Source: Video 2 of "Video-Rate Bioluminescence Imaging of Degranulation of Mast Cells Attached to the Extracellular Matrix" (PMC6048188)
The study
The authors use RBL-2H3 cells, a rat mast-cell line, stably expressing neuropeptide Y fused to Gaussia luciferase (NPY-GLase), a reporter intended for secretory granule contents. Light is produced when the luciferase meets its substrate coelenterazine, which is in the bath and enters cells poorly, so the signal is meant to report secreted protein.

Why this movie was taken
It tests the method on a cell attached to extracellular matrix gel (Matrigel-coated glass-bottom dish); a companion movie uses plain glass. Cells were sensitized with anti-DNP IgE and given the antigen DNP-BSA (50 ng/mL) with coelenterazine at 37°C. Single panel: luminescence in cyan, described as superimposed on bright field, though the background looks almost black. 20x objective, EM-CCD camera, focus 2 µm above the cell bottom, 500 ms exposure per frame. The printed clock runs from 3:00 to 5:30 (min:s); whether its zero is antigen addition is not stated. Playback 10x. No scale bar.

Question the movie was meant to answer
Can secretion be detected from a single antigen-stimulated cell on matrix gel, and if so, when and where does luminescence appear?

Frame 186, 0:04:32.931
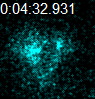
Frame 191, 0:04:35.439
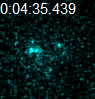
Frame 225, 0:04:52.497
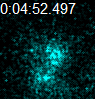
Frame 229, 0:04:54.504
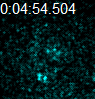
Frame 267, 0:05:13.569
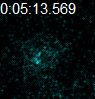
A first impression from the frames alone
Release appears at successive new sites across the cell within about three seconds. Seen: after a cloud grows at about 4:50 to 4:51, light appears at new, more distant places in successive exposures. At 4:52.5 two broad clouds are bright while the first site has dimmed. A single diffusing cloud would spread and dim around its origin, not build bright secondary centres. Inference: a trigger may be travelling across the cell (calcium wave, cortical actin or lipid wave) or fusion may spread between granules. Travelling calcium and cortical waves are known in mast cells, but an exocytic wave cannot be established from one sequence in a small number of exposures.

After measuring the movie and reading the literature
One release burst lights several cell sites
In one three-second burst a stimulated mast cell released its granule contents at several separate places in quick succession, but across the cell's other bursts the order of places is not consistent enough to show a wave.

First what failed. A wave needs sites to light in order of position, burst after burst. Of six testable bursts in this one cell, one (5:14-5:17) is ordered, and the burst that prompted the finding is not significant by itself (p=0.08 or 0.19). Pooled tests give 0.02-0.54 depending on threshold and on how bursts are cut. The same test finds idealised waves of random direction in 7-8 of 8 synthetic runs at each of four speeds, so it is not blind, though it is weaker for single bursts. Calcium, actin and further cells cannot be tested from these files.

What is seen is sound. A mast cell that meets antigen empties granules, and released luciferase makes light outside it. At 4:50 light grows at a left-central place, then falls sharply at 4:51.5 as a second place, 13-14 um away, appears; by 4:52.5 a lower and a right place are bright. Total light keeps rising after the first place has dimmed. A cloud that only decays and spreads would leave values of 15-35 at places where 149-187 are measured. So material was released at several places. The succession is partly simultaneous: the lower place was rising already in frame 222, and lower and right jump together.

Across the movie, separated places fire close in time more often than independent ones would (joint count 76 against about 43-45, p=0.0015-0.004), using a measure that subtracts surrounding halo. Pair by pair only 4-5 of 16 are below 0.05, and some pairs never coincide. I infer a trigger shared by the whole cell, with places answering after variable delays. A calcium rise is the simplest candidate, since antigen-driven oscillations in these cells are reported to correlate with exocytosis, but the bursts here are not demonstrably rhythmic (p=0.22-0.72), so pacing by an oscillation is not shown.

The companion cell on glass fires nearby places in turn without a march across the cell (0 of 1).

The source paper prints this very sequence in Fig. 5B and describes pulsatile release from different areas. It does not analyse order or co-firing; that measurement, in one cell, is all that is left as new. By eye, the last panel of that strip does not match its time stamp in the movie.

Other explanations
1. Travelling trigger. For: burst 268-275 is ordered (p=0.004, or <0.001 with the 5-frame gap), left to right like 221-226, and survives correction for six bursts (an earlier detector gave p=0.014). Its value is weakened because one very large cloud at frame 275 is split into many 'sites'. Pooled p=0.02-0.04 at two of three thresholds with a 3-frame gap. Against: ordered in 1 of 6 testable bursts; the reported burst itself gives p=0.08 (3-frame gap) or 0.19 (5-frame gap); the others p=0.25-1.0; pooled p=0.31-0.54 with a 5-frame gap and 0.18 at the highest threshold; 0.19 with the other detector; signed left-right p=0.09-0.75. Sites 15 px or more apart start in one exposure in 7 bursts. Positive control: synthetic waves of random direction at 8, 16, 24, 40 px/frame were found in 8/8, 8/8, 7/8, 7/8 runs, so the test sees idealised waves through three bursts; it has less power in single bursts. Probability about 0.2.

2. Independent random sites bunched by chance or by rising overall activity. The local-shift joint test argues against it (p=0.004) but one cell and residual halo leave room. About 0.1.

3. Slow actin fronts as direct relay: RBL fronts move at nm/s, too slow for about 14 um in 1-2 s. About 0.02.

4. Granule-to-granule fusion across the cell: same-exposure starts far apart argue against it; possible within one site. About 0.05.

5. One diffusing cloud, flow or drift, noise or clipping: forward model fails by 5-12 fold at the upper and right sites; clouds at frames 100 and 150 shift at most about 1.5 px over the next exposure; centroids of other clouds drift up to about 4 px over two exposures (150, 222, 275). About 0.03.

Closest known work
Nearest opened: PMC6048188 (source), the same cell and frames, reporting pulses from different areas. Left as new: only the onset-order and co-firing measurements, in one cell.
PMC4133723 (opened): antigen-driven Ca2+ and PIP2 oscillations in RBL-2H3; up to 7.0 oscillations between 2 and 5 min across conditions; states that Ca2+ oscillations correlate with granule exocytosis. No release sites mapped in the passages read.
PMC6405992 (opened): RBL actin fronts at nm/s with degranulation areas; much slower.
PMC11378572 (opened): mast-cell Cdc42 and actin waves; no release imaging in passages read.
Tried, not open: PMC3777337 (actin and Ca2+ oscillations with cycles of vesicle secretion), PMC3037335 (Ca2+ waves initiate antigen responses in mast cells), PMC3557052 (travelling and standing actin waves); known by title only, and any of them may already cover the explanation.
Abstracts only: PMC3182179, PMC5681557, PMC6442490.

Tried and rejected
Burst rhythm: withdrawn, p=0.22-0.72 against reshuffled bursts; detected intervals depend on smoothing. ROI co-firing: replaced by disc-minus-ring contrast, which keeps a joint excess but fewer significant pairs. Single diffusing source and drift. Order tests with two detectors, three thresholds, two gaps, and synthetic wave and random controls; of six random-order controls one gave a false signed p of 0.0125. Distance against lag: 24.9, 23.5, 25.6, 25.6 px at lags 0-3, no growth. Spearman onset-distance is positive in the tested bursts (0.05-0.75), significant in 3 of 6, but measured from the earliest event and therefore biased; not used. Not run and not possible here: calcium or actin imaging, raw photon counts, more cells, no-antigen movie. Paracrine triggering by neighbours was not tested.

